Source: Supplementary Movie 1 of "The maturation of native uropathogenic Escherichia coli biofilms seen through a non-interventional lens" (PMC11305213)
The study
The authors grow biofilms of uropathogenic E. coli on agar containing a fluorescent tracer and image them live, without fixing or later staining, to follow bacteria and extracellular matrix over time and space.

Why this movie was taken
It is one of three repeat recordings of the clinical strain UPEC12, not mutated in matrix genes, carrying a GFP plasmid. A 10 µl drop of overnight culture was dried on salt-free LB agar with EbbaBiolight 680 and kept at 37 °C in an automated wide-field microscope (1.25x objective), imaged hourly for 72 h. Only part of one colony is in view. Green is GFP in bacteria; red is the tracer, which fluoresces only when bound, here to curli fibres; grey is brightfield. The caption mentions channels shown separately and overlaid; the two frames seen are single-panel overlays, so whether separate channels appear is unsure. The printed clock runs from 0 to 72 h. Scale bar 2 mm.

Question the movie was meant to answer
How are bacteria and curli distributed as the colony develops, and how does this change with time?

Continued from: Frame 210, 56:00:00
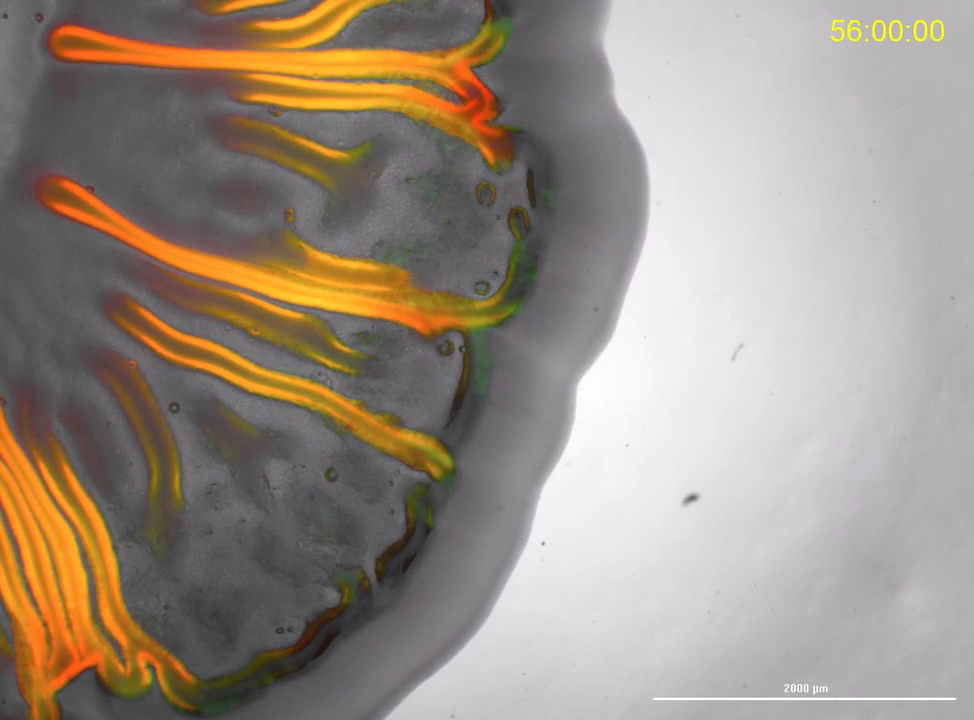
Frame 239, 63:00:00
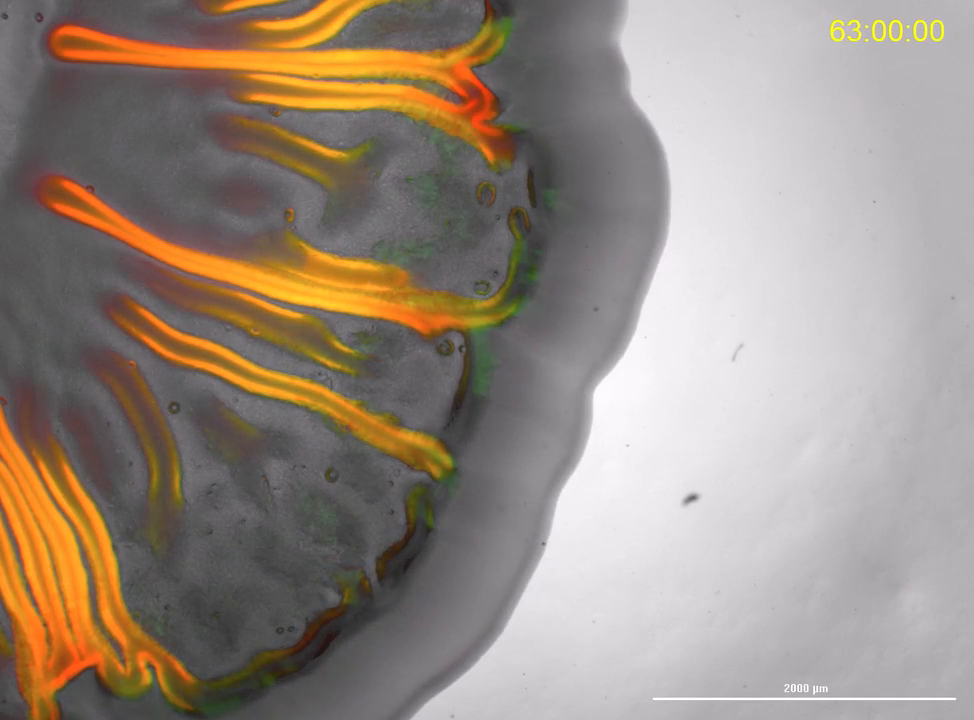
The biofilm's outward growth is still winding down while bacteria slowly become more detectable within its flat, older sheet. The rim gains roughly 115–140 µm in seven hours, or 16–20 µm per hour, with bulges ahead of notches by about 25 µm. Nutrient depletion, drying agar or both could explain the slowing. The fold core stays locked and the apron remains smooth.

GFP patches between the upper ridges and just above the central ridge brighten gradually and become more continuous, and faint ones appear in the lower sheet, where little was visible before. They gain no obvious curli-bound tracer and no new fold forms beneath them, so buckling is not needed for GFP to rise. Nearer the colony centre, a shallow hollow above the central ridge does the opposite, slowly gaining tracer without GFP, so curli are still accumulating in some flat sheet. Stable GFP probably accumulates as slow-growing cells thicken locally. The patchiness could also reflect uneven plasmid retention, or cells making little curli; in other E. coli populations, curli expression is bimodal (PMC12713406). This overlay cannot separate these possibilities.

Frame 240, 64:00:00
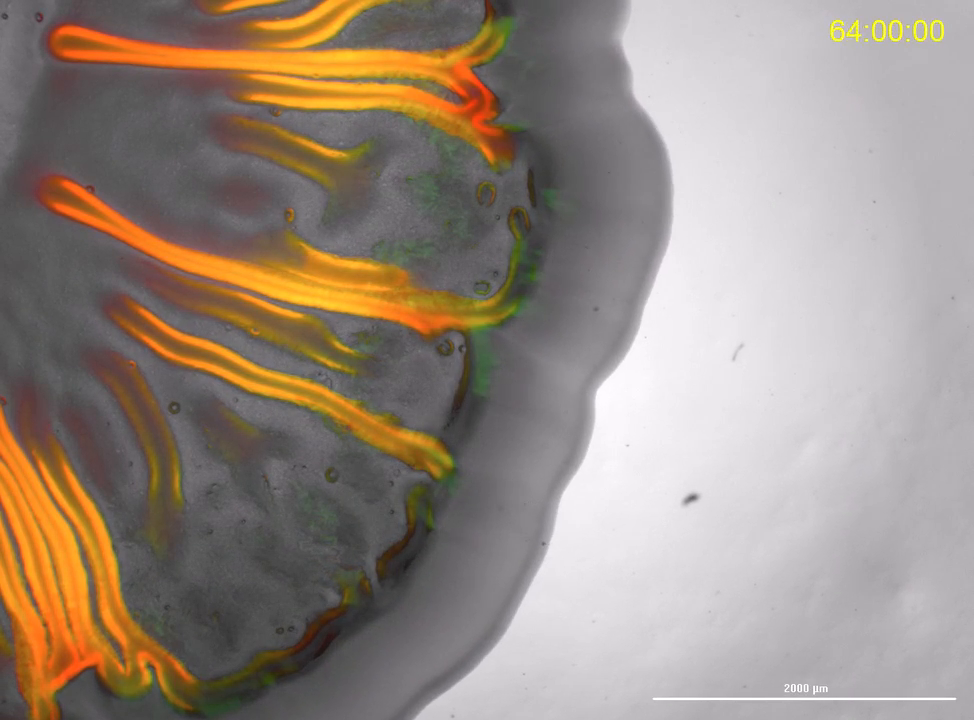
The biofilm changes little in this hour: the apron creeps about 15–20 µm onto fresh agar, matching the slow spread since 56 h, while the ridges, buckles and rim-parallel arcs keep their positions. At most, bulges gain a few micrometres more than notches, too little to show the scallops deepening.

The GFP patch at the apron's base stays beside its arc while the rim moves away. The inner apron is therefore not sliding outward with the rim, and new spread is probably added nearer the edge, with little outward push from the folded sheet; slow thickening of the inner apron is not excluded. GFP patches in the flat sheet also keep their outlines, which fits cells held in place and accumulating GFP locally rather than swimming or mixing, though an hour is a short test. They gain no clear curli-bound tracer, and the balance of tracer and GFP along the ridges is unchanged, so any further curli build-up there is too slow to detect hourly.

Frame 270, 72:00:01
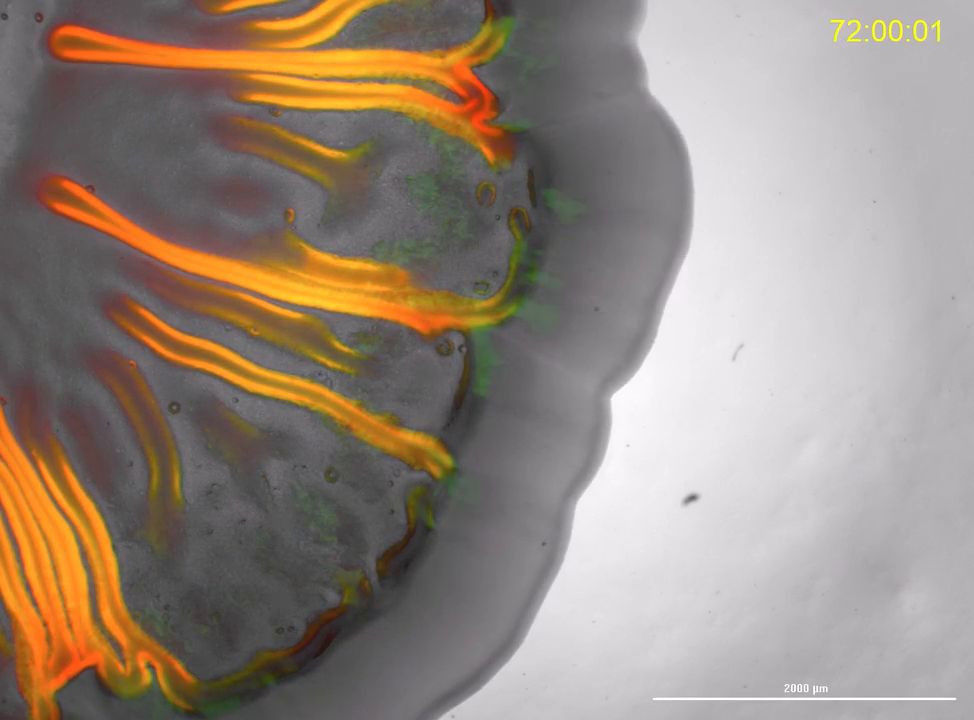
The biofilm ends the recording with a locked, curli-rich folded core, while bacteria become detectable in the inner part of the apron. The older GFP patch outside the rim-parallel arc mainly brightens in place. Patches beside a loop-shaped buckle and the end of the central ridge's curved branch, already faint at 64 h, extend about 60 and 150 µm outward, and another spreads nearly 300 µm beyond the upper fork, mostly after 66 h. Their inner sides stay fixed, which suggests local thickening or GFP accumulation more than wholesale sliding, though cells could also creep outward.

These patches gain no obvious curli-bound tracer and do not buckle, so curli there remain scarce or undetectable, or the tracer is locally limiting. In the older sheet above the central ridge, the shallow hollow nearer the colony centre keeps gaining tracer without GFP. The rim advances about 140 µm at the main bulge and 110 µm at the neighbouring notch, roughly 13–18 µm per hour, slightly deepening that scallop. Growth is slow but has not stopped, so the colony is still expanding at 72 h.

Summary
Uropathogenic *E. coli* builds a matrix-bound sheet that buckles as growth meets friction with the agar. Through 5 h, cells thicken the deposited patch and its rim spreads at about 60 µm per hour, without detectable GFP or tracer. Faint radial folds appear by about 10 h, as spread rises to about 135–145 µm per hour. GFP and curli-bound tracer become detectable along them between 13 and 14 h. By 24 h, compression has concentrated into a few dominant ridges, whose inner tips stop advancing at about 22 h and whose outer ends fork and join by 33 h. Around 36–43 h, rim-parallel arcs and loop-shaped buckles form, probably because compression near the edge becomes more radial. The fold belt slips outward briefly at 41–45 h, perhaps releasing stress. The core then locks, while a smooth apron widens at a slowing rate, about 15 µm per hour by 72 h. GFP patches emerge at the apron's base from about 46 h and in the flat sheet from about 52 h. Nutrient depletion, drying or both probably slow spread.

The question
The movie answers partly. Bacteria and curli are detected together mainly in folds: first in radial ridges (14–15 h), then in forked ends and rim-parallel arcs (33–43 h). Within ridges, curli-bound tracer outweighs GFP at inner tips and some outer junctions (24–72 h). GFP later appears without obvious tracer in flat regions and beside the fold belt (46–72 h), and one inner hollow gains tracer without GFP, while the apron shows no clear curli. The balance differs between recordings of this strain: one repeat shows diffuse tracer across flat sheet, another more GFP. Brightfield shows cells spreading well before and beyond detectable GFP, so GFP is an incomplete map of bacteria. Ridge thickness, display range, oxygen-dependent GFP maturation, tracer supply and a single wide-field overlay of one sector prevent measuring amounts or depth.

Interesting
1. Folds precede detectable curli here (about 10 versus 14 h), but in one repeat a diffuse tracer ring marks the old drop edge by 8–10 h, before folds are clear. Curli below detection may therefore stiffen the sheet early, perhaps with cellulose; in other *E. coli*, well-defined wrinkle patterns need both (PMC13432020). The order is uncertain. Test *csgA*, *bcsA* and double mutants with more sensitive imaging.

2. Ridges lock while the apron spreads unbuckled, and notches in the rim often align with ridge ends. Early mechanics may fix the later outline, with ridges restraining nearby growth. I am confident of the locking, moderately of the restraint. Test by cutting ridges, tracking embedded beads and varying agar stiffness.

3. GFP patches brighten without folds or obvious tracer, with fixed inner sides (46–72 h). They could be curli-poor subpopulations, late local thickening, better-oxygenated cells or areas of uneven plasmid retention. The patches are clear; their identity is not. Test with a *csgB* reporter alongside a chromosomal constitutive marker, confocal sections, plasmid-retention plating and fresh tracer added late.

